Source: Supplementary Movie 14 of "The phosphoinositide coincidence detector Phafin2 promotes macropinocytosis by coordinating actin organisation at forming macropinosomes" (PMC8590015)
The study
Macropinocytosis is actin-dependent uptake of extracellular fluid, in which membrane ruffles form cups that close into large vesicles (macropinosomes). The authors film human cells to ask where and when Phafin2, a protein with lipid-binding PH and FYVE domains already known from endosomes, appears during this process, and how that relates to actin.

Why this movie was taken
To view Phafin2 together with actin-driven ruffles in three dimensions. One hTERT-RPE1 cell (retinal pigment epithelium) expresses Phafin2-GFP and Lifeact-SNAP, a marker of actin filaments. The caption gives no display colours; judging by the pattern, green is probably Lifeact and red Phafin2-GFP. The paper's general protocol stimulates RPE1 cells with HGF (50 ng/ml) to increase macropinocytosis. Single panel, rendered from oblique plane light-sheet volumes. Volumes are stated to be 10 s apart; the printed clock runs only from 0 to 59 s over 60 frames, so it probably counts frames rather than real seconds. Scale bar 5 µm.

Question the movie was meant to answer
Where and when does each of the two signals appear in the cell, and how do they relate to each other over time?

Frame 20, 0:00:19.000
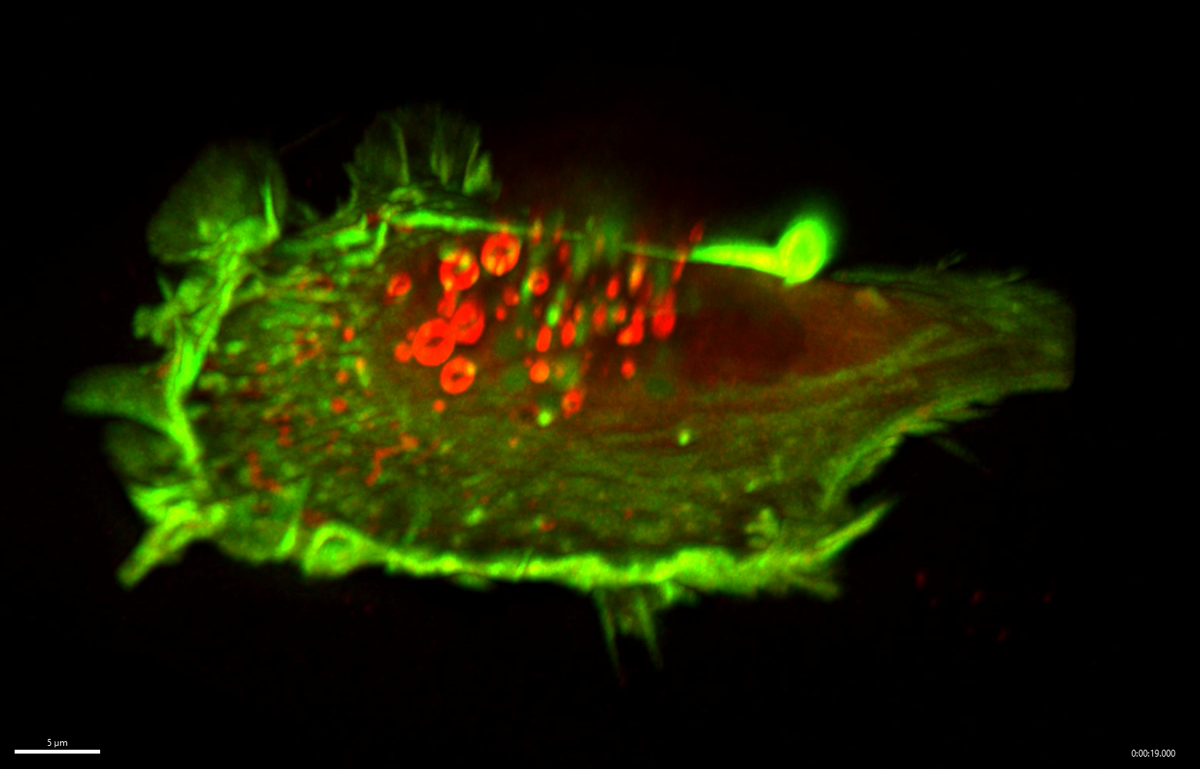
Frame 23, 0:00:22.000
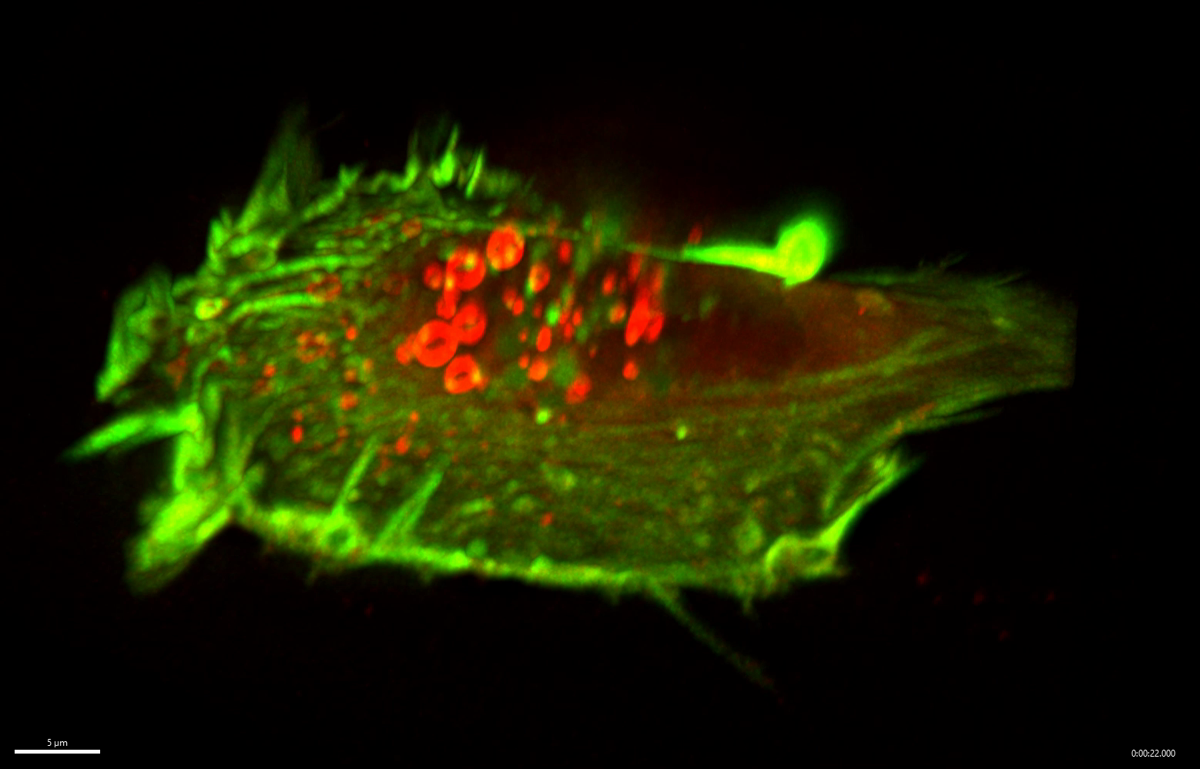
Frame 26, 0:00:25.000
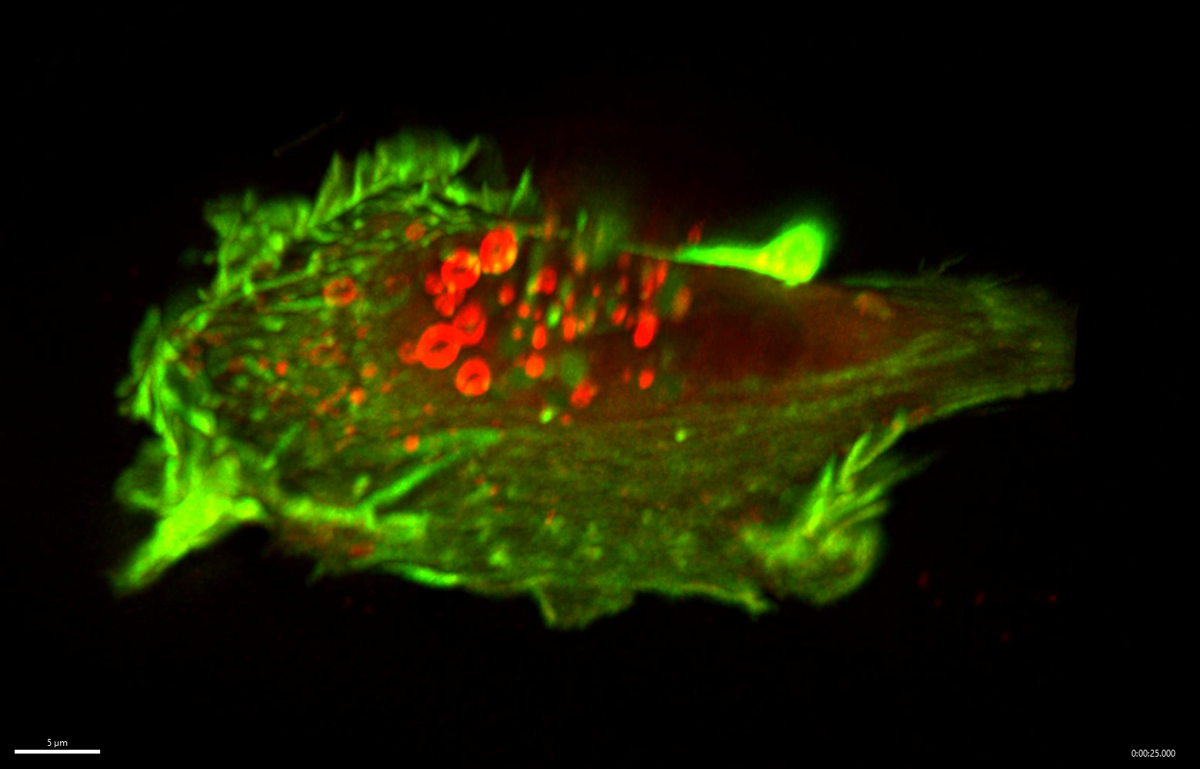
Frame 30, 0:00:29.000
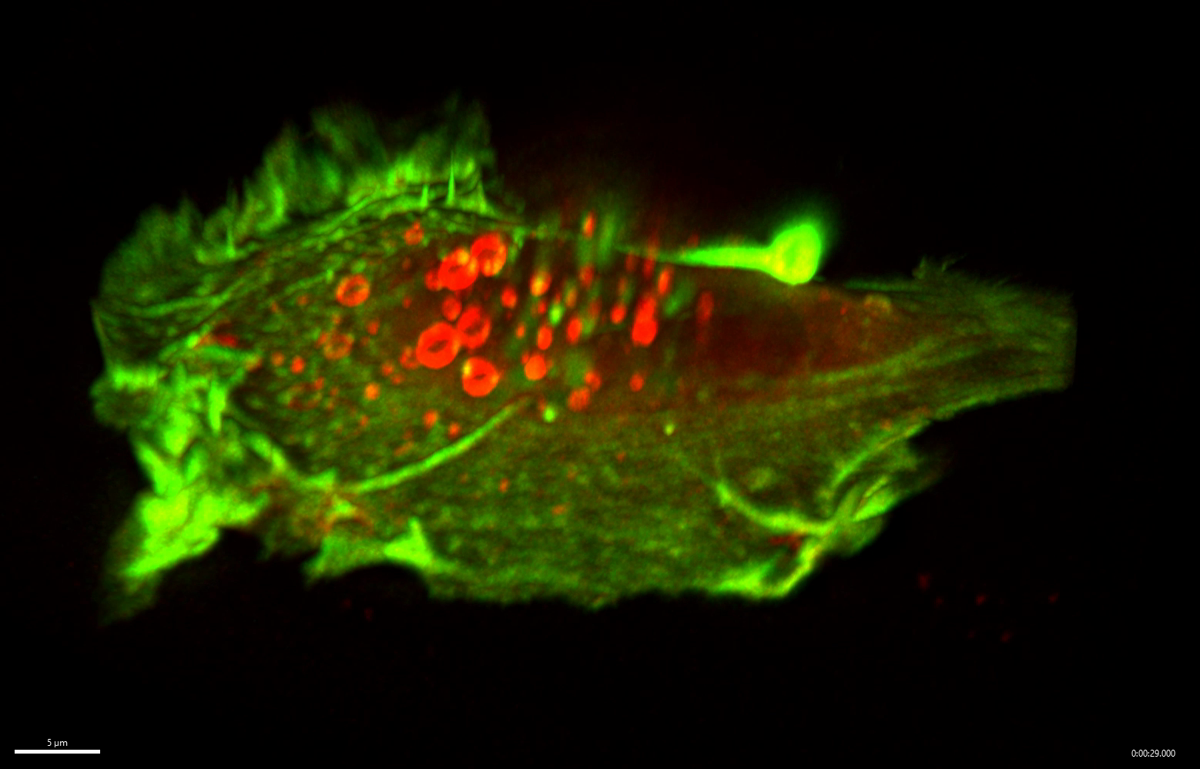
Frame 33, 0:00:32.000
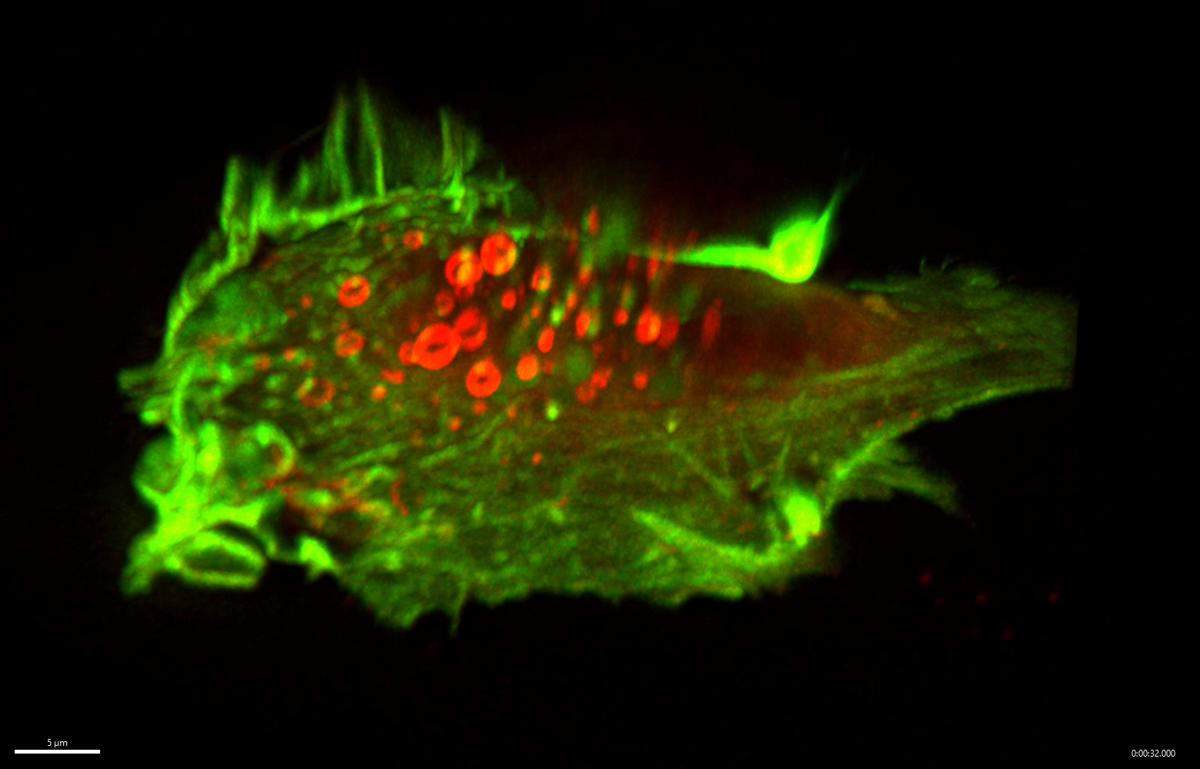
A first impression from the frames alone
A rosette of Phafin2 beads turns into a smooth ring. Seen: in frames 21-24 this compartment looks like several separate Phafin2 beads around a dim centre; it dims, and by frames 33-36 is a smooth, bright ring. My notes treated it as crumpled membrane relaxing. Another reading (inference) is that small Phafin2-positive endosomes dock around a young macropinosome and merge into it, so part of the coat arrives by vesicle fusion instead of from the cytosol. Phafin2 microdomains on one membrane would also look beaded.

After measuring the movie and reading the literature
Bright dots meet a young vesicle's faint ring
A young fluid-filled vesicle already wears a faint, continuous coat of the protein Phafin2 when a few separate bright dots come to lie on its edge and stop being visible as dots; whether they fuse with it is untested, and they carry too little signal to make most of its later coat.

After a ruffle closes, the new macropinosome sheds actin, carries Phafin2 briefly, loses it, then gains a lasting endosomal coat. The lead says one such vesicle first looks like a ring of Phafin2 beads and later like a smooth ring, perhaps because small endosomes fuse into it.

Fusion is not shown. Against it: puncta approach and end at the three real rings 4 times, while displaced rings give 2.2 on average (p=0.19), and the summed signal is not conserved when the puncta reach ring B. Content mixing and a membrane dye, which would decide, are absent from this movie.

The beaded look is real. With Lifeact display crosstalk subtracted, bright spots sit on the compartment at frames 18-24. Total signal falls from 68k to 39k units between frames 23 and 27, then recovers to 70k by 33, resembling the published pulse, dip and rise. But the compartment was never only beads: a dark lumen is seen at frames 10-12, a faint ring from 13, and a continuous shell by 17. Late smoothness is exaggerated by display clipping, 44% of the rim at frame 36, though only 0-5% to 34.

Some beads were separate bodies first. One on ring B closes in over frames 12-21 and one on ring C over 27-32, so 2 of 3 scored rings show it; a second on B is likely, and an apparent third failed a check because it nearly vanishes for two frames. Movie 15 shows a similar event on one ring; three other movies give no clear case, and in Movie 1 a bead beside a ring pulses with it and never merges.

Beads carry little. Each holds about 6-11k units. After its dip B gains 31k, C gains 83k with one obvious bead, and A gains 86k with none obvious. Movie 15's ring hardly changes at contact and nearly doubles afterwards. So visible beads are a minority of the later coat in 4 of 4 rings, in display units from rendered or compressed images; direct recruitment of the remainder is inferred. B's first rise is the exception: two beads could supply close to half.

The source paper reports the two phases and squeezed-then-round shapes, and plots the dip; its light-sheet panel follows a different macropinosome. I found no mention of small puncta joining. The nearest known result is vesicle clustering, docking and fusion on Dictyostelium phagosomes and macropinosomes. What is left is a small, unproved case of that kind.

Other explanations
1. Chance overlap or docking without fusion, then dimming or departure: about 0.35. For: null test not significant, sums not conserved, B loses 43% at frames 23-27; Movie 1 bead never merges; the paper reports no homotypic fusion in phase one. Against: P2 closes steadily over ten frames and the C punctum over six; no re-emergence seen.
2. Crumpled membrane relaxing (first reader's notes): about 0.12 as the main cause. For: the paper describes squeezed, irregular first-phase vesicles. Against: P2 and the C punctum are separate bodies first.
3. Microdomains or tubule buds on one membrane: about 0.12 as the main cause; may explain the smaller beads at (10,-8), (10,5), (22,7) px. Phafin2 recruits JIP4 to tubulating subdomains.
4. Crosstalk or actin patches: under 0.03; beads persist after unmixing and have no matching Lifeact spots.
5. Coat recovery mainly by visible vesicles: about 0.05; against, the budgets and ring A. Puncta too dim or too fast to see at 10 s are not excluded.

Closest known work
Nearest, PMC13143211 (opened): Dictyostelium; small PI(3,5)P2/SnxA- and Rab7-positive vesicles cluster round phagosomes and macropinosomes, dock and fuse, giving mixed delivery and in situ supply; 2xFYVE instead is a smooth ring. Same beaded-to-ring logic; different organism, probe, stage, and fusion there is shown by content delivery to phagosomes. What is left as new here: Phafin2 puncta reaching young RPE1 rings in 2 of 3 rings plus one, with a minority signal share; not fusion.
PMC10397212 (opened): collisions and fusions with EEA1 endosomes trigger conversion of small endosomes in cultured cells.
PMC514490 (opened): says macropinosomes seldom fuse with early endosomes in EGF-stimulated A431 but do in macrophages and dendritic cells (citing older work, not opened).
PMC8325962 (opened): Phafin2-JIP4 tubulating subdomains on macropinosomes, same cell type; cites Pedersen 2012, whose title says Phafin2 promotes endosome fusion (title only).
PMC2576169 (opened): SNX5 macropinosomes, fusion with late endosomes/lysosomes.
PMC8590015 (source, opened).

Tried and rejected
Enrichment of puncta ending at rings: 4 v 2.2 expected, p=0.19; rate p=0.055; an earlier comparison with distance bins was biased by the ring mask. Signal conservation at merger: not shown in B, masked by growth in C. P4 as one continuous docking punctum: rejected, nearly absent for two frames. Crosstalk as source of beads: rejected. Smoothness after frame 34: partly clipping. Beads as main coat source: budget too small. First track of ring C drifted and was redone; ring-B automatic centres at frames 12-13 not used. Frames 46-60 too crowded to score.

